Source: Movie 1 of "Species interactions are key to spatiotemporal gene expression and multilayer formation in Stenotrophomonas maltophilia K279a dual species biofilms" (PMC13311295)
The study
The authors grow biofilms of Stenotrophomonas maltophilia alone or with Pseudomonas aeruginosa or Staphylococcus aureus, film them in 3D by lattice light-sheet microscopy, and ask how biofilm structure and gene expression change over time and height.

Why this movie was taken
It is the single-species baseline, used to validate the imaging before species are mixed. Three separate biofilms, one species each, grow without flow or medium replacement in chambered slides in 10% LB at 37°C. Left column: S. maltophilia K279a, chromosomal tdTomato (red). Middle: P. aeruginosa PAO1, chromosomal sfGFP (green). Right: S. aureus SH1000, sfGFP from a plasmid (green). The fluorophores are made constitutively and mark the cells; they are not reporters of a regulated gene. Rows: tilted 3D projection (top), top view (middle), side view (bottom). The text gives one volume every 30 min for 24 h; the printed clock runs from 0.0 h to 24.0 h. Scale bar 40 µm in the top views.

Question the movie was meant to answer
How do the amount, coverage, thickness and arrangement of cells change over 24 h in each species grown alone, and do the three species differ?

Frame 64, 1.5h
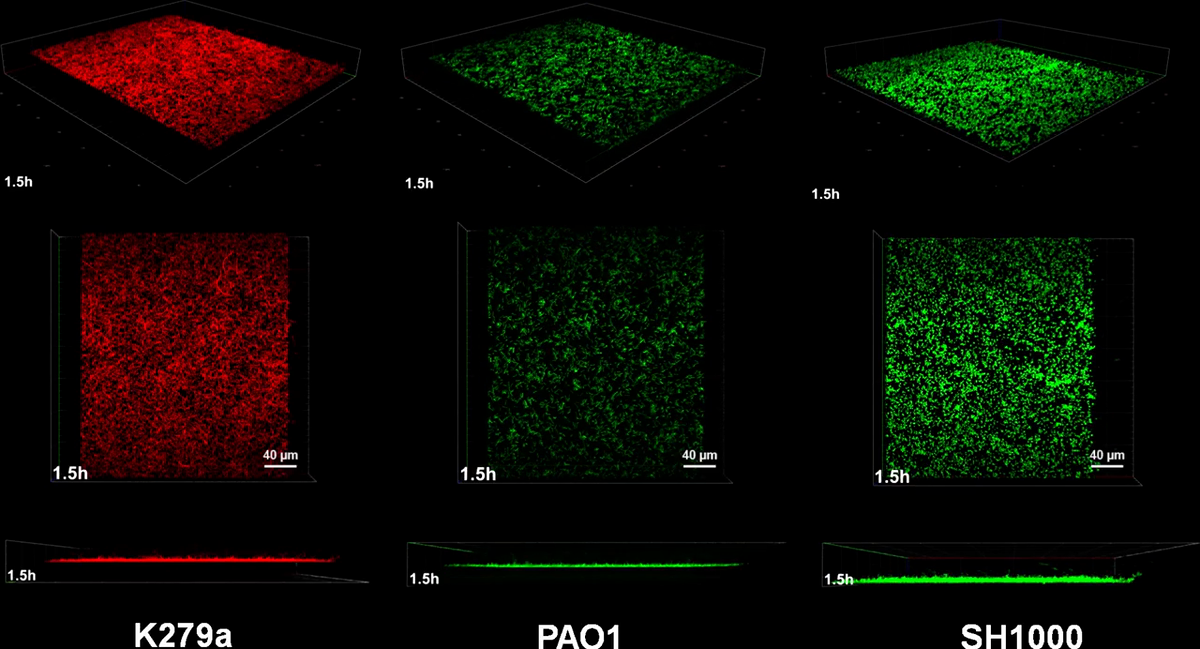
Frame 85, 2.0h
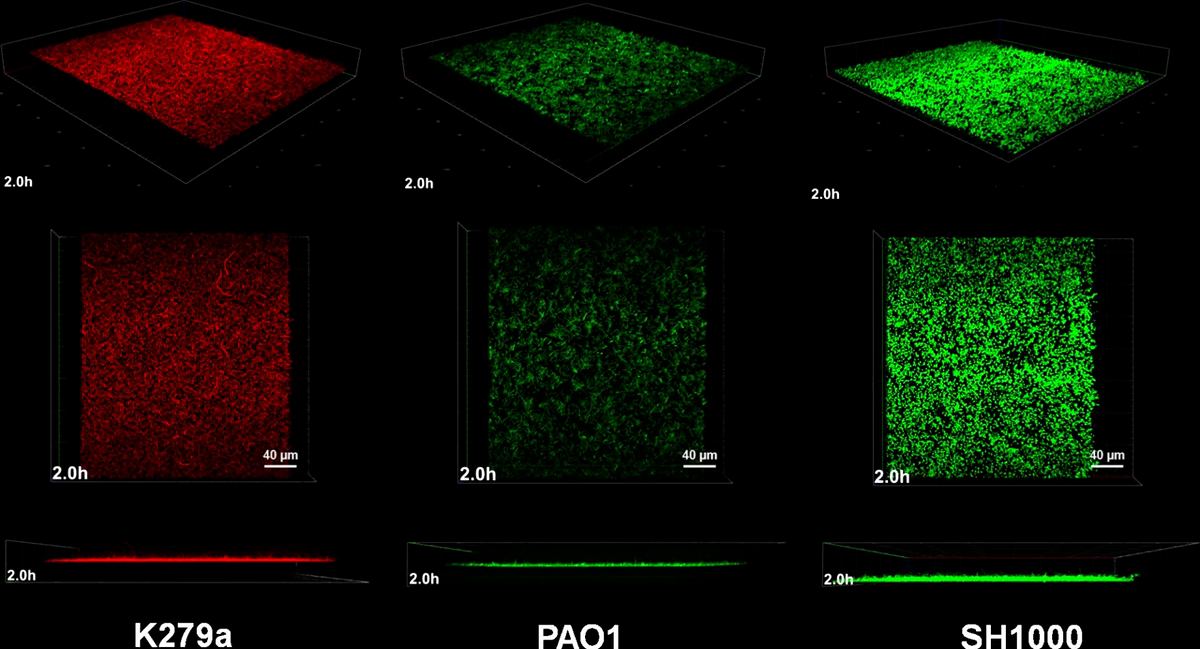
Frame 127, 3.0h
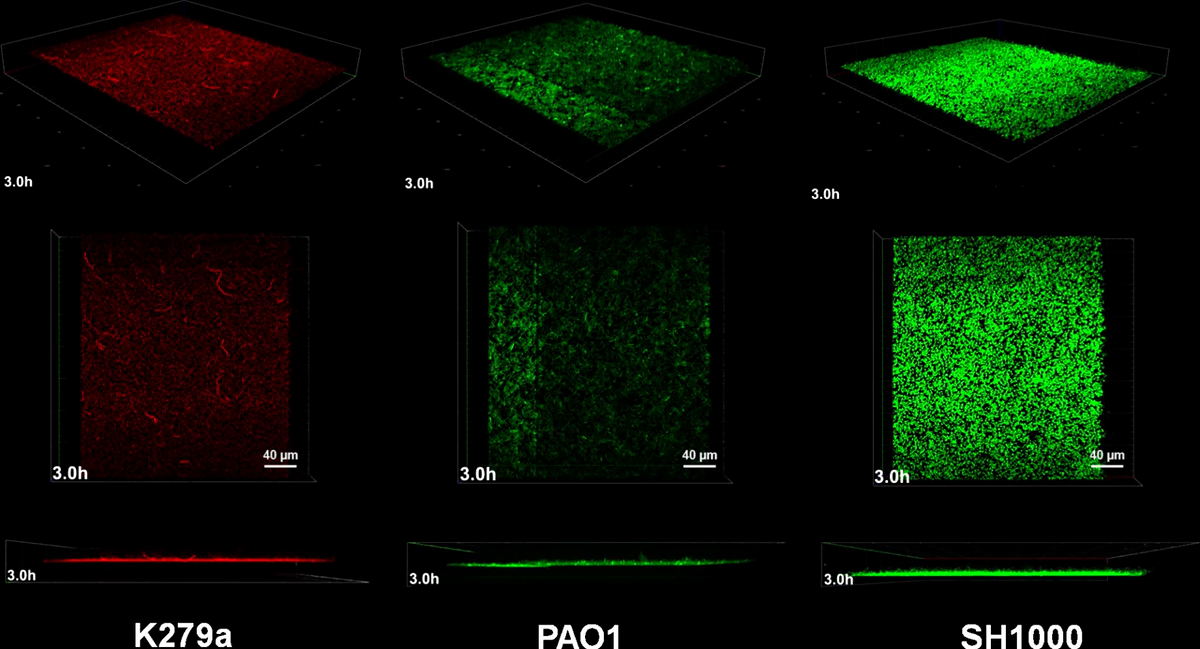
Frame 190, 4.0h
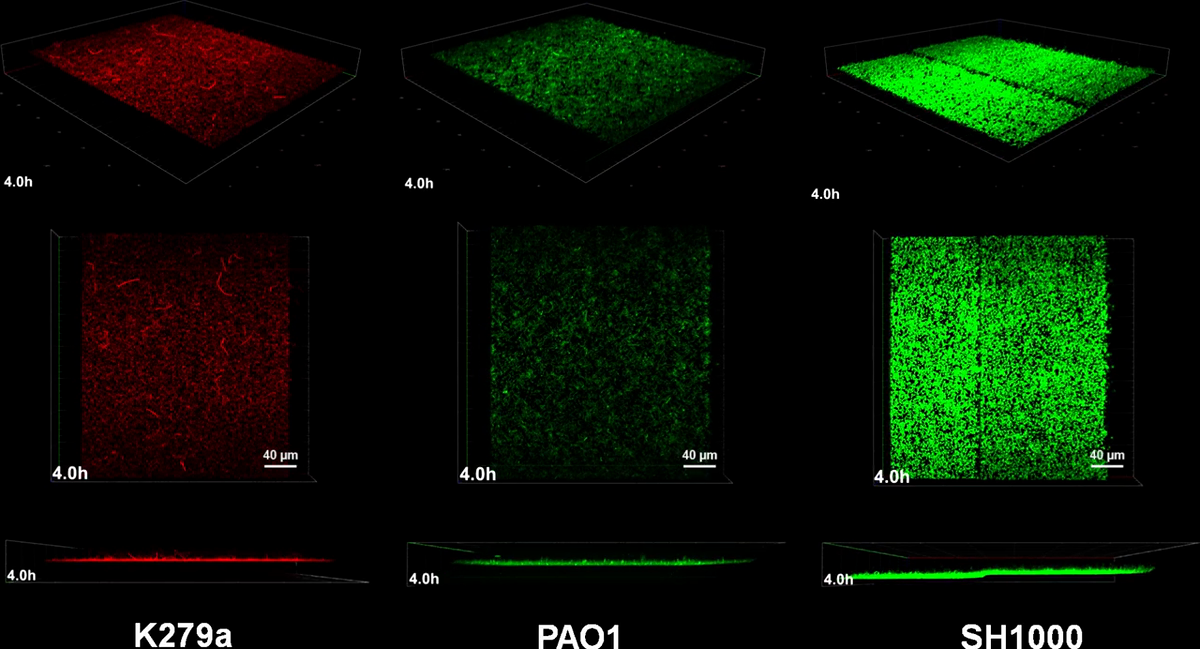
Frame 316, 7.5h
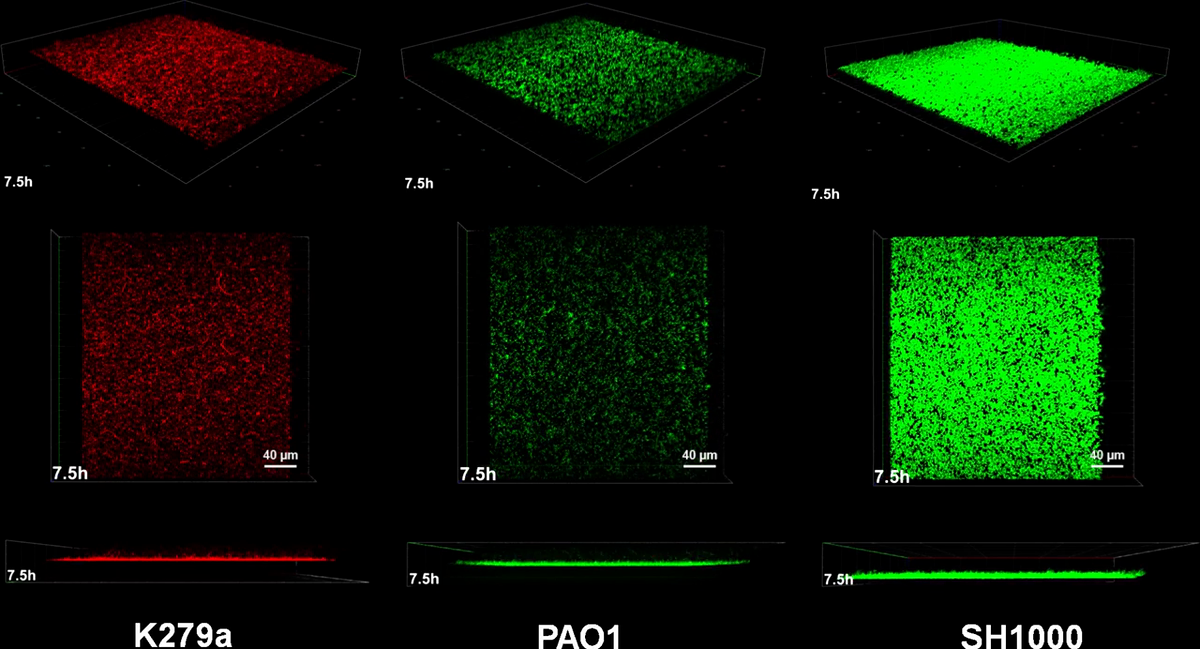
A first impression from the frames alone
S. maltophilia covers the glass within about 1.5 h, stays a thin carpet for hours, then fills the space above it. Seen: the carpet is nearly complete by 1.5-2.0 h, but the side profile stays thin until a sparse haze appears at about 7 h. The haze thickens from about 8.5-10 h and fills fastest at about 10.5-12 h. A population that stacks simply because the floor is full should rise soon after confluence. Inference: cells may need matrix, a regulated switch, a change in oxygen or nutrients, or a large enough suspended population before they stack. Dim upper cells could have been missed earlier, so the length of the delay is less certain than its existence.

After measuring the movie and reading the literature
Bacterial carpet thickens gradually, then fills in late
In the one Stenotrophomonas-only biofilm filmed here, bacteria cover the glass within about 1.5 hours and fill the space above mostly after 10 hours, but the upper layer was never flat in between, and the paper already describes and plots this course.

The tests that would settle this, cell counts by height in raw volumes and replicate monocultures, cannot be run here. Everything below rests on 1 of 1 monoculture movies of K279a, as rendered.

The first reader saw S. maltophilia cover the glass quickly, wait for hours as a thin carpet, and then fill the space above. The first and last parts are in the pixels. Cover rises from 8% to 82% of the field in 1.5 h, and the side profile grows from about 5 px to 17 px, mostly between 10 and 12.5 h.

The middle part, a flat pause to about 7 h, is not confirmed. Some cells stand above the floor from the first hours. The upper-band signal rises to 2-2.5 h, dips to 3.5 h, then climbs, doubling about every 2.8 h until 10 h, when it speeds up to about 0.65 h for roughly an hour. The early signal is faint and carries about 20% error from floor alignment. What remains is a change of rate.

That change must be read with care. The cells dim between 1.5 and 3 h and brighten again between 7 and 12 h. A dim upper cell that brightens seems to appear. The 10 to 11 h jump is twofold at a low threshold and about sixtyfold at a high one. Some of it is probably real; how much cannot be told.

Three K279a columns in two other movies, all co-cultures or a reporter, show a gradual rise in 3 of 3 and the sharp fill in 0 of 3. They also count partly against me: their upper signal looks flat for the first 3 to 5 h, so a shorter delay is not excluded.

The source paper already reports the sequence: density rises at the base within 2 h, followed by 'vertical thickening from 6 to 12 h'. Fig. 1C shows volume peaking at 2 h, roughly halving by 8-9 h, and rising slowly without a visible step at 10-12 h. Fig. 1D has cells at 25 um in some volumes from about 2-3 h, though the top bin fills continuously only from about 11 h. The apparent waiting is therefore, on the authors' measurement, a period of loss and rebuilding.

The plain explanation is a dense inoculum settling onto and growing over a small floor (my arithmetic), then gradual build-up, with rendering exaggerating the end. The cause of the late rise is untested, and nothing here singles out a regulated switch. The one remainder I did not find reported is the speed-up near 10 h in this field.

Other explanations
1. Regulated switch to stacking after a real pause, about 0.07. For: rate change near 10 h; flat first 3-5 h in the 3 other columns. Against: no flat pause in this movie; cells above the floor in Fig. 1D from 2-3 h; no sharp fill in 3 of 3 other columns. Untested: no matrix stain, signal measurement or mutant.
2. Mainly a display or brightness effect at 10-12 h, about 0.13. For: median brightness doubles over 7-12 h and the jump grows from 2x to 60x with threshold; no step in Fig. 1C. Against: area doubles at the lowest threshold; Fig. 1D changes slightly at about 10-12 h.
3. Late arrival of suspended cells, or oxygen/nutrient change altering growth or fluorophore maturation, about 0.1. For: static well without medium change. Untested; 30-min sampling cannot separate suspended from attached cells.
4. The 2-3.5 h dip as turnover of the first carpet: a separate event. For: texture correlation 0.16; the paper reports decreasing volume to 8 h. Against: confounded by dimming.

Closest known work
Nearest: PMC13311295 (source, opened): same movie, same sequence stated and plotted; it reads the intermediate phase as volume loss and reorganisation, not a pause. Left as new: only the speed-up near 10 h in this one field.
Nearest other paper: PMC10714729 (opened in passages): same group, strain, inoculum and slides; K279a first to colonise the bottom layer; sampled at 24, 48 and 72 h, so no early kinetics.
PMC5932162 (opened in passages): 24 h microtitre biofilm assay; no time course there.
PMC6086056 (abstract opening only): DSF signalling in K279a.
PMC11275835 / PMC12121927 (abstract openings only): gene-expression patterns in Vibrio cholerae biofilm development; other species and method.
Searches on monolayer-to-multilayer transition and coverage-then-thickening gave no closer match.

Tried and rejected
First side-view crop missed the biofilm and was redone. Side-view and fringe texture correlation, meant to tell attached from suspended upper cells, was dropped: the side-view null reached 0.55, and the fringe correlation was highest at 10-10.5 h, when few cells should be there, suggesting fixed drawing elements. mmc9, mmc10, mmc13 rejected as repeats. P. aeruginosa in the main movie also shows a gradual upper rise after about 4 h (3.4 to 41.5), so slow build-up is not peculiar to S. maltophilia. In mmc11 the K279a signal with S. aureus drops abruptly between 13.5 and 14 h (133.7 to 111.6), so rendered intensity can step for unexplained reasons there. Height after about 11-12 h not interpreted: Fig. 1D is capped at 25 um and the side view saturates.

